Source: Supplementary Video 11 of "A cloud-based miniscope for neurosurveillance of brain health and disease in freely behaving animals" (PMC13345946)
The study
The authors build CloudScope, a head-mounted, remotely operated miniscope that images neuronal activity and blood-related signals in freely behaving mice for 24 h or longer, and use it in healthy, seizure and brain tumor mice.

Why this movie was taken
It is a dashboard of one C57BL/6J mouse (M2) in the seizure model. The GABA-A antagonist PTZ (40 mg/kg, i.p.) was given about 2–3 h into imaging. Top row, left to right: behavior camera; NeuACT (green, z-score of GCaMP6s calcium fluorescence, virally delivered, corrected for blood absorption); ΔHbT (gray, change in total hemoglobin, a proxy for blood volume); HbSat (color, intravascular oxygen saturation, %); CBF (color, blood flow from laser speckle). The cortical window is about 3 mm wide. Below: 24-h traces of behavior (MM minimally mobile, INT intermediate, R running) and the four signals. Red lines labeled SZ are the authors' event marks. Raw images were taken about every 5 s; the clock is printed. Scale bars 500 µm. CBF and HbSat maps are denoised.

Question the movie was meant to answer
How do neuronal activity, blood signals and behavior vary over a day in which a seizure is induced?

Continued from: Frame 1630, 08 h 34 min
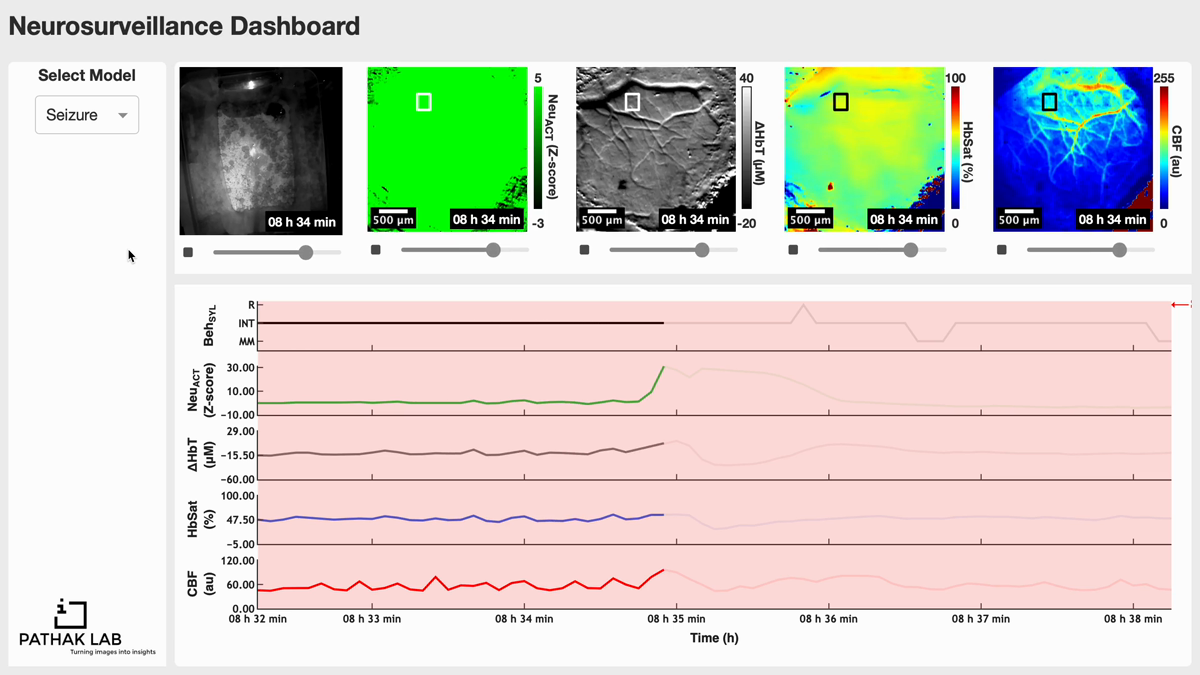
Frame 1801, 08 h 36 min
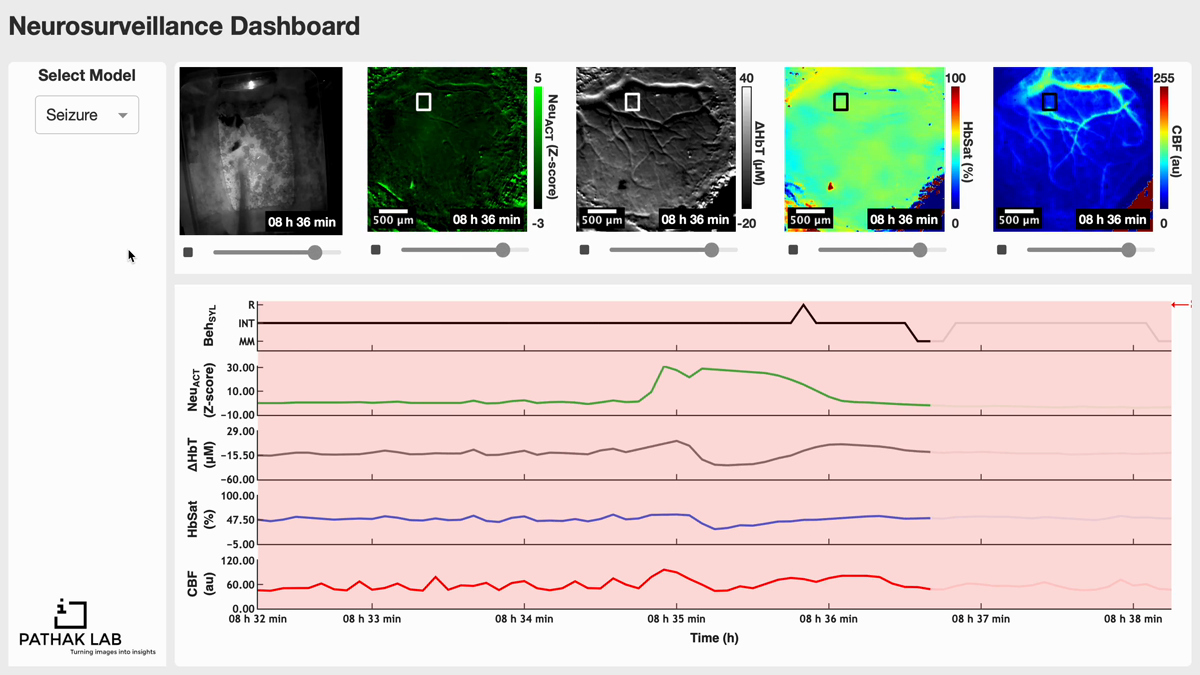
The cortex sustains this discharge for about 50 s, and its oxygen supply falters more mildly than during the PTZ seizure. NeuACT dips to about 22, climbs back near 29, then falls slightly below zero. Meanwhile CBF drops from 97 only to baseline, about 45, ΔHbT to about −33 and HbSat to about 28–30%, lowest around the large surface vessel. Flow merely at rest level cannot meet seizure demand.

A front crosses the window, as it did after PTZ. Blood volume and saturation collapse first on the side opposite the marked box, about 10–15 s into the discharge, and the edge reaches the box's side within about 10 s, near 11 mm/min. The authors' wider-scale maps of this discharge (Supplementary Video 10) show the dip is local: calcium falls on the box's side while staying high opposite, then climbs as the front arrives. A spreading depolarization riding on the seizure fits this, at or slightly above its usual 3–9 mm/min [PMC13607438]. Falling blood absorption may inflate the climb, but not explain the dip. Activity later ends in the same order, last near the box.

Vessels refill while activity declines, and CBF overshoots to about 82, probably through dilators such as adenosine, before returning near 50. HbSat recovers to about 50–55%. The mouse is briefly scored running late in the discharge, then minimally mobile, consistent with a short postictal pause.

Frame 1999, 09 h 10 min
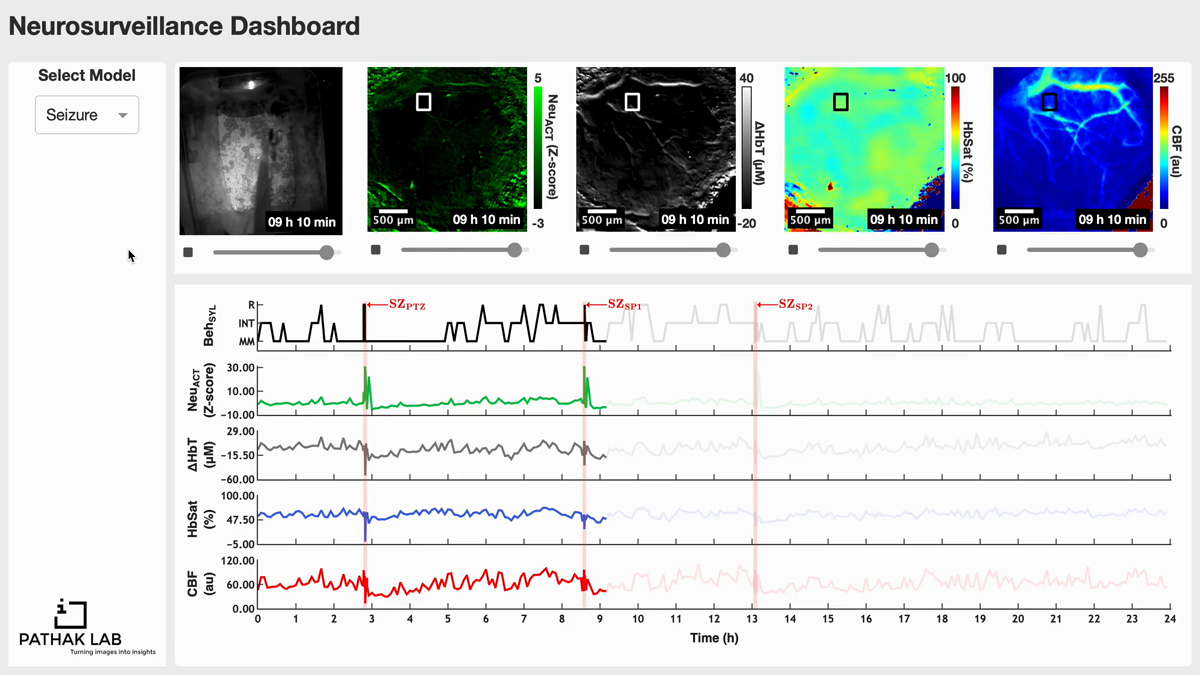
The cortex enters another prolonged post-seizure depression, again with its blood supply turned down. Neurons fade to about −3 by 8 h 38 min, while HbSat holds near 50–57%, as quieter tissue uses less oxygen. The panels stamped 8 h 40 min, and the second peak of about 21 on the 24-h trace, are not a new surge: they repeat the dip in the discharge at about 8 h 35 min, with the same half-emptied blood-volume map and the same view of the mouse. The cortex between 8 h 38 and 8 h 45 min is therefore unseen.

The depression then deepens. By 8 h 50 min neurons are dark across nearly the whole window, CBF has dropped to about 40 and blood volume has left the tissue between the large vessels; at 9 h 10 min mean CBF is near 50, and faint activity returns in part of the window. HbSat bottoms near 45% around 9 h and is still only about 50%, slightly below the low point after PTZ. As after PTZ, flow falls again minutes after it had recovered, which suggests a delayed arteriolar constriction, perhaps through COX-2 products, although the mouse's stillness could contribute. The mouse returns to intermediate movement before settling for a longer quiet period.

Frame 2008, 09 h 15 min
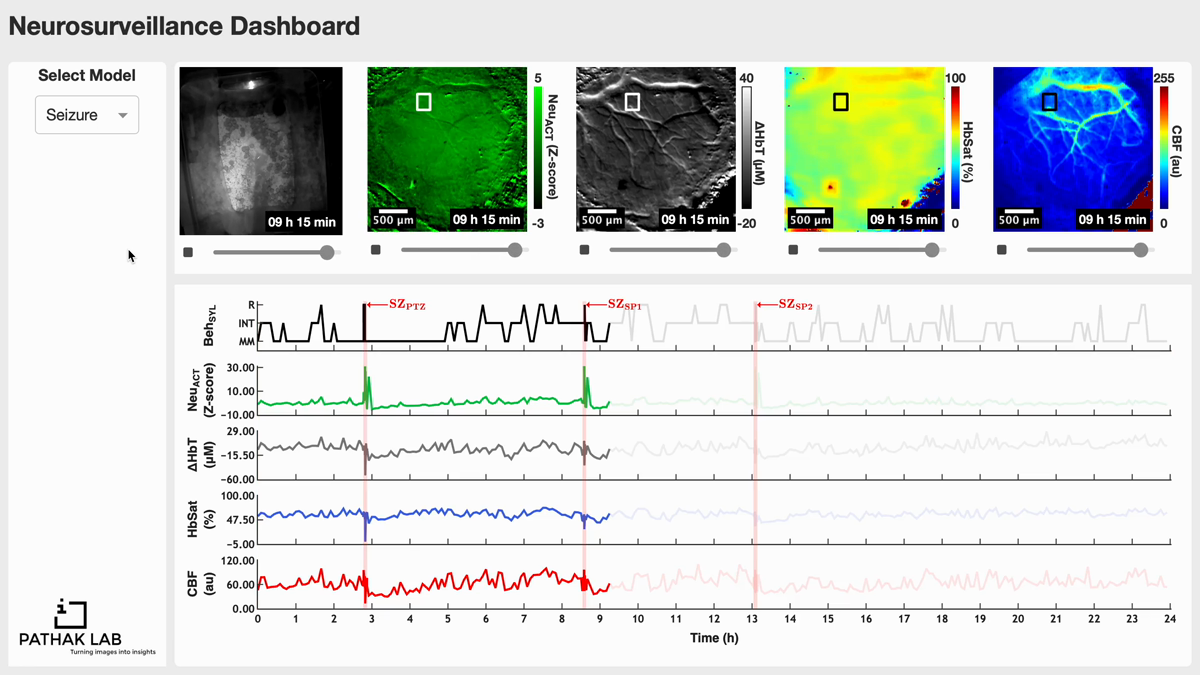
The cortex lifts out of its second depression as the mouse becomes active again, and its blood supply rises with it. Neurons brighten across nearly the whole window, bringing mean NeuACT from about −2 to slightly above zero: a return toward ordinary activity, with no sign of a renewed discharge. Blood volume returns to the tissue between the large vessels, small branches carry more flow as mean CBF approaches 60, and the saturation map moves to roughly 60%. Arterioles can therefore still dilate enough for delivery to outpace use.

The mouse moves from minimally mobile to intermediate at the same step, so arousal, probably through noradrenaline and acetylcholine, may drive both neurons and vessels, although coarse sampling hides which changes first. This supports the idea that stillness contributed to the low flow. The upswing comes about 40 min after SP1; a similar, short-lived one came about 55 min after PTZ, long before full recovery there. It therefore shows that the tissue can respond again, not that the depression is over or milder this time.

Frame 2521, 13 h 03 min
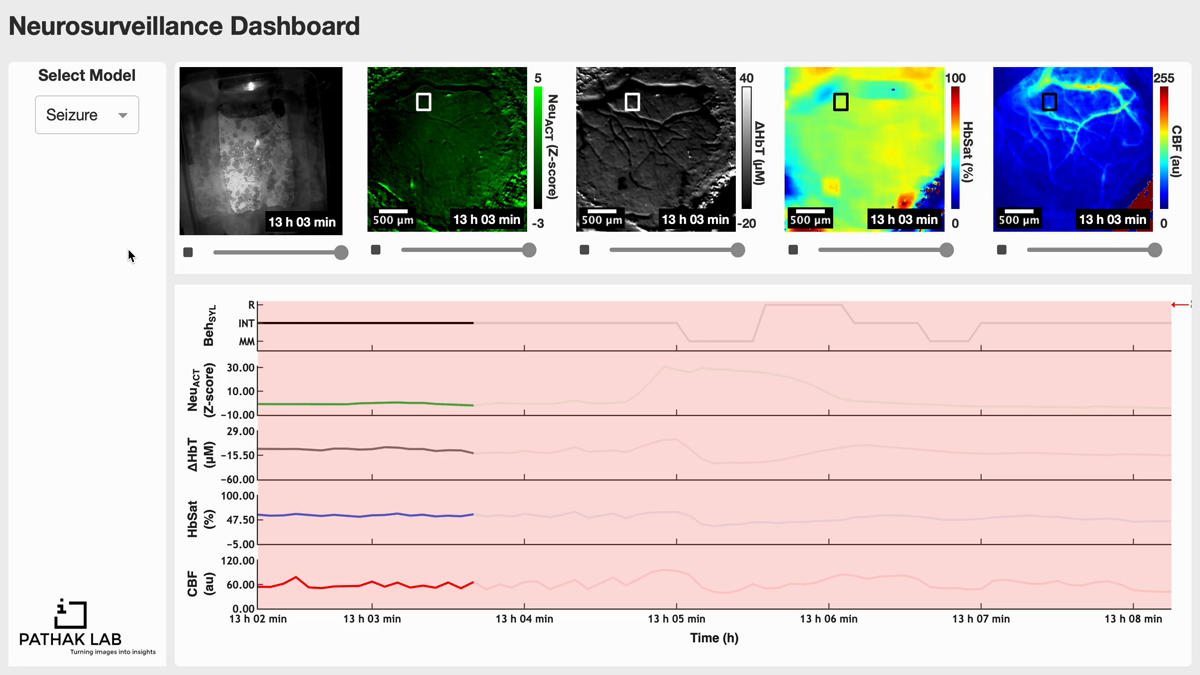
The cortex keeps its recovery: over nearly four hours its neurons and blood supply again rise and fall together, with no third seizure-scale surge. During running at 10 h 10 min, neurons brighten across most of the window and HbSat reaches roughly 75%, while both are lower at 11 h. A similar but milder rise at 11 h 55 min supports the view that the 9 h 15 min upswing was lasting, and that arousal-linked dilation still delivers more oxygen than neurons use.

Before SP2, neurons quiet to around or slightly below zero. Mean CBF stays near 55–65 after one brief rise to about 80, and HbSat near 58%, so neither low flow nor oxygen shortage precedes the event so far. One side of the window darkens slightly in the last samples, with a small fall in blood volume, but this is too small to call preictal suppression. The mouse remains intermediate. The pale trace places the surge about a minute ahead; as before SP1, excitability could be changing in cells these maps do not reveal.

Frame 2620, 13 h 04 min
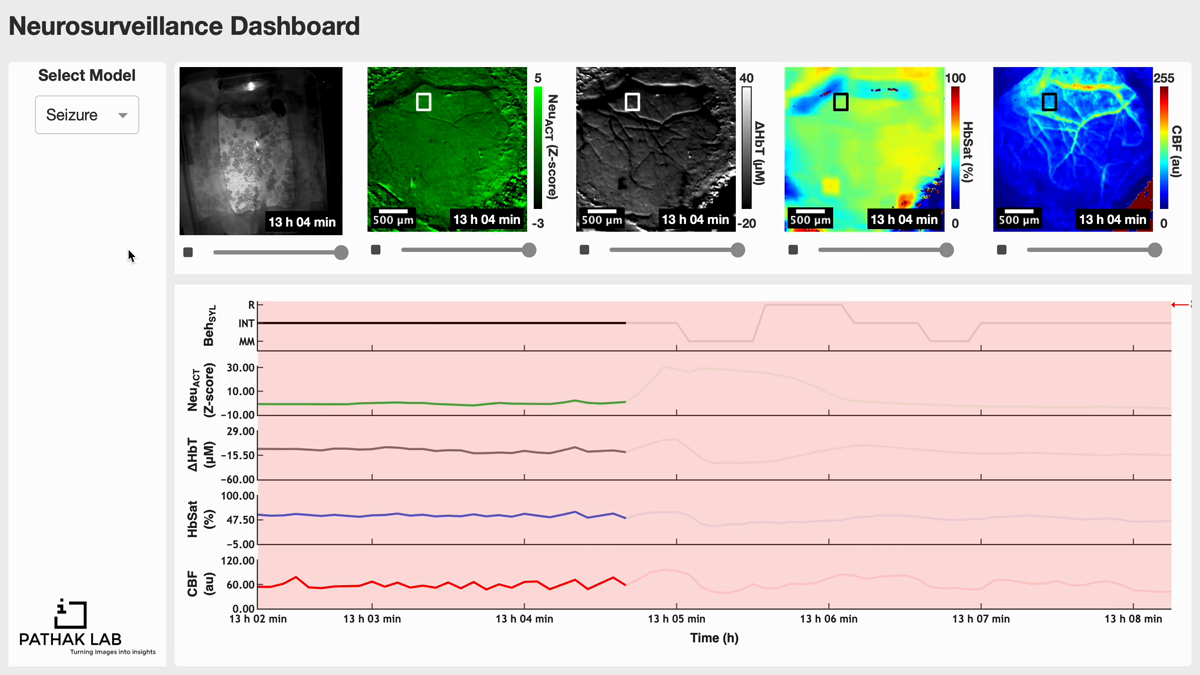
The cortex becomes mildly more active in the last minute before its third large discharge, and its vessels still respond. Mean NeuACT rises from about −2 to 1–2 and neurons brighten across most of the window, including the side that had darkened, so that darkening was transient rather than a sustained preictal suppression. No intense focus emerges, and this activity remains below the roughly 5 seen with running.

Near 13 h 04 min 20 s, NeuACT, blood volume, HbSat and CBF rise together, consistent with a brief, arousal-like event and intact neurovascular coupling. CBF then pulses again to nearly 80. Its successive pulses, about 15 s apart, grow somewhat, but as before SP1 they probably reflect vasomotion and brief activity. HbSat slips to about 50% in the last sample as CBF eases, too brief to indicate oxygen failure.

The mouse remains intermediate. The pale trace places the steep rise seconds away, again suggesting abrupt recruitment, perhaps from deeper or unseen cortex.

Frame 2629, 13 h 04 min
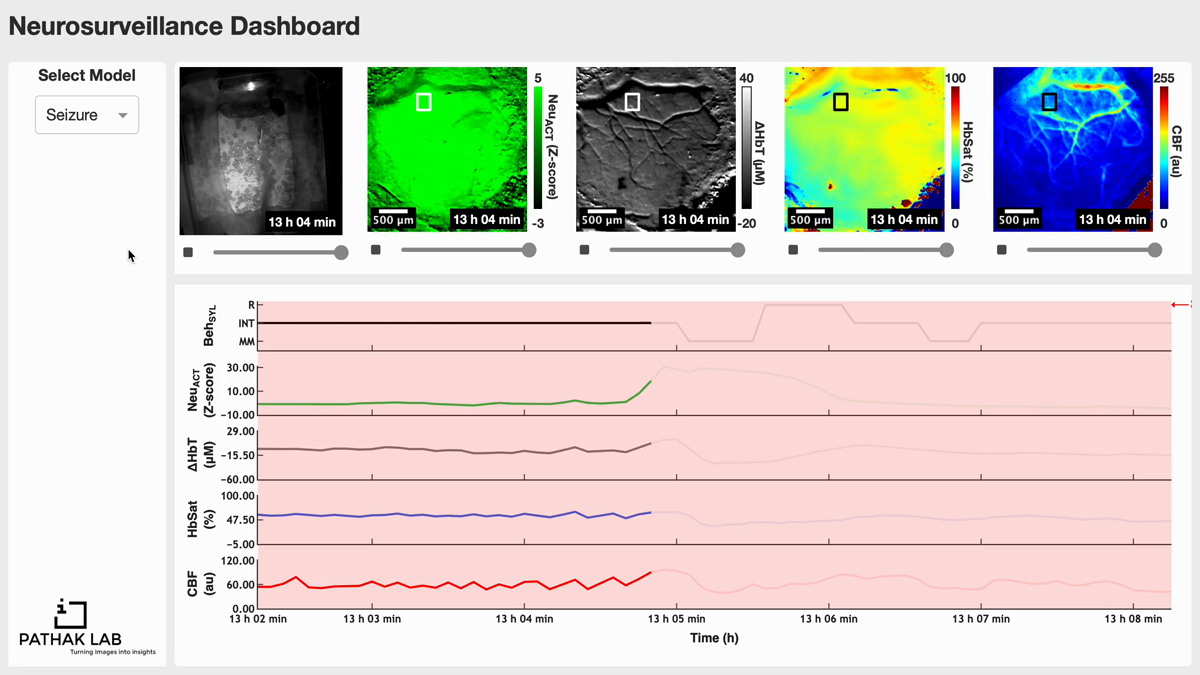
The cortex breaks into its third large discharge, ten hours after PTZ, and its vessels again answer at once. Mean NeuACT climbs from about 1 to 8 and then 19 over about 10 s, and neurons across nearly the whole window pass the map's limit. This far exceeds the running level, with the mouse still scored intermediate. The climb is slightly less steep than at SP1, but recruitment is still fast enough to favor synaptic spread, probably after inhibition gives way. The saturated map hides any focus, and the large margin vessel appears dimmer, possibly because blood overlies the tissue there.

CBF rises from about 60 to 92, blood volume increases in tissue between the large vessels, and HbSat recovers from about 50% to 63%. Blood along the margin vessel, poorly oxygenated moments ago, is now much better saturated, so arteriolar dilation probably delivers more oxygen than neurons extract. The preceding HbSat dip was therefore transient. As before SP1, neither low flow nor lasting oxygen shortage precedes onset.

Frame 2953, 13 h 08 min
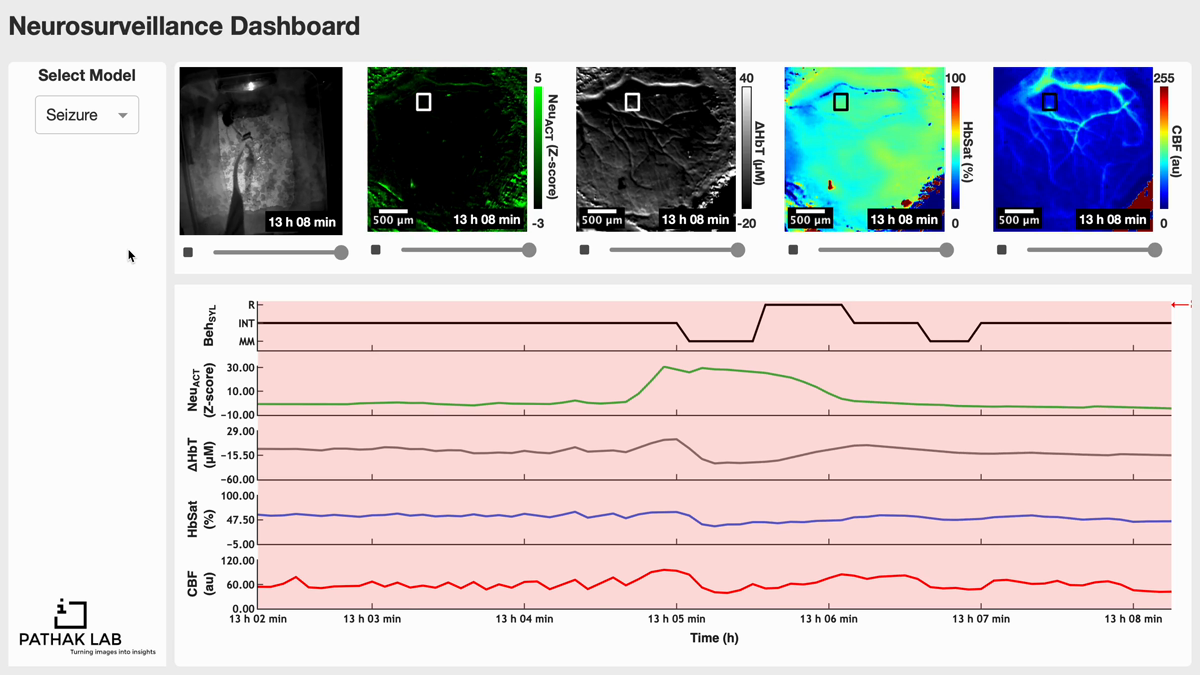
The cortex sustains its third discharge for roughly 70 s, then falls silent, while its oxygen supply fails partially, as at SP1. NeuACT peaks near 30 and holds above 20 for about a minute. CBF reaches 97, then drops to about 40; ΔHbT falls to near −30 and HbSat to about 35%, with tissue volume and small-branch flow lost across the window. Probably arterioles constrict after their initial dilation.

The same front passes a third time: blood volume and saturation fall first opposite the marked box, and a sharp edge moves to the box's side in roughly 10–15 s, near 9 mm/min. Its repeated start and path suggest a fixed vulnerable or entry region beyond that margin, and its speed again fits a spreading depolarization, with arterioles constricting behind it. Without electrical recording this stays an inference. Activity also ends first opposite the box and lingers on the box's side. Vessels refill as neurons quiet, and CBF rebounds to about 85.

The mouse goes from minimally mobile to running during the discharge, possibly ictal running. By 13 h 08 min NeuACT is about −4, with CBF and HbSat both near 43. Because the mouse is scored intermediate, stillness alone cannot explain the low flow; postictal constriction probably contributes.

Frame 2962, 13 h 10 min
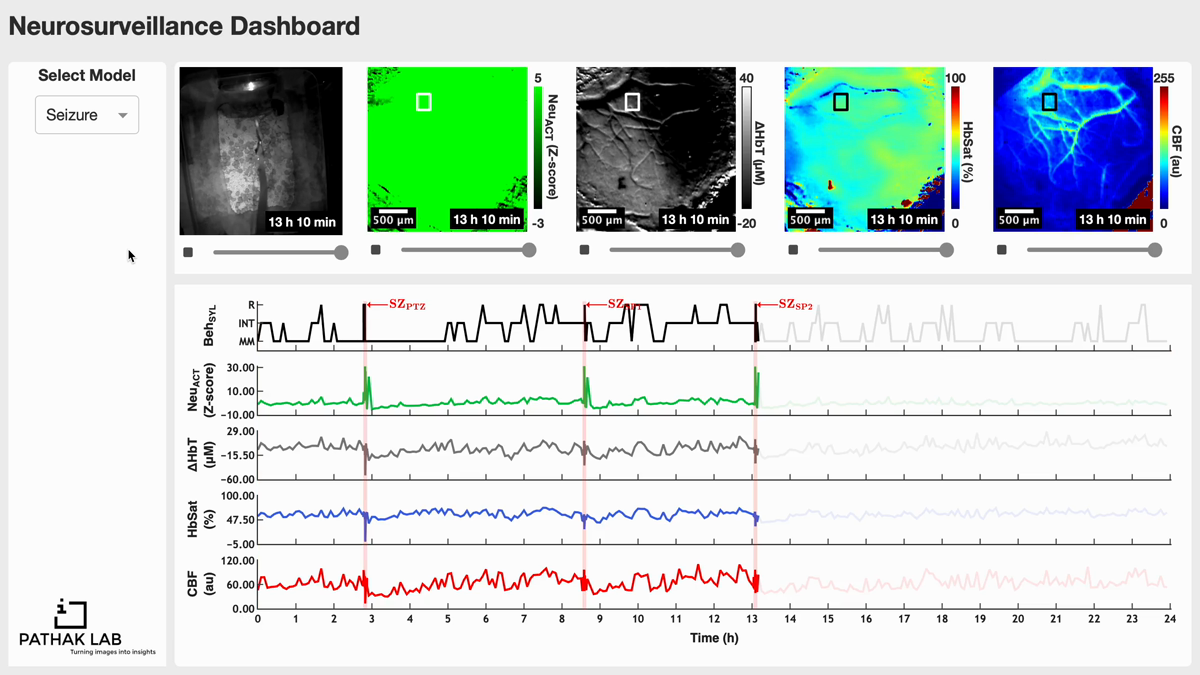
The cortex does not visibly erupt again here; its last directly seen state is the silence of 13 h 08 min. The neuronal, blood-volume and flow panels stamped 13 h 10 min, together with the view of the mouse, repeat the state at about 13 h 05 min, and the jump of the 24-h trace to about 26 matches mean NeuACT at that moment. The saturation panel still carries the 13 h 08 min map. As after the PTZ seizure, the dashboard has rejoined its 5-min series inside the discharge, so a second surge minutes after the third cannot be inferred.

What the repeated maps do show is the front caught partway. Tissue on one side has lost blood volume and much of its small-branch flow while the other side stays filled and perfused, with a fairly sharp boundary near the marked box. A body-wide fall in blood pressure or apnea would not readily draw such a line. Neurons exceed the map's limit on both sides of it, so high calcium is not simply a result of lost blood absorption.

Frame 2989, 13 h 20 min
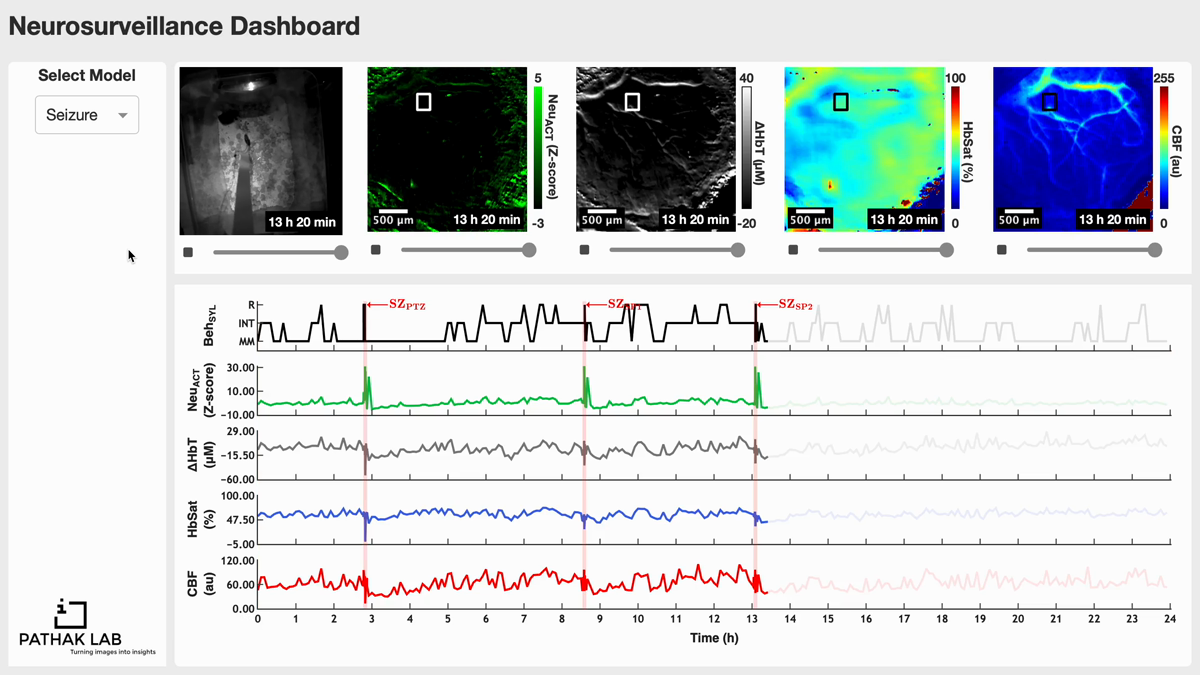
The cortex is in its third post-seizure depression, with its blood supply again turned down. The panels stamped 13 h 15 min still repeat the discharge at 13 h 05 min, now with its saturation map as well, so their high calcium, fixed blood-volume boundary and HbSat near 55–60% say nothing about this time. The 24-h trace already has NeuACT below zero by 13 h 15 min.

At 13 h 20 min, the first new maps, nearly the whole window is dark, mean NeuACT is about −4 and only one margin retains weak signal. Blood volume and small-branch flow are low on both sides of the window, with mean CBF about 40, ΔHbT near −19 and HbSat about 45%. Flow had rebounded at the end of the discharge, so this is again a delayed fall, as after PTZ and SP1, probably reflecting postictal constriction; in mice and rats such hypoperfusion can last over an hour [PMC5154758]. Oxygen is scarcer than at the same stage after PTZ, although neurons are equally quiet. The mouse passes from intermediate to minimally mobile, so reduced arousal may add to this.

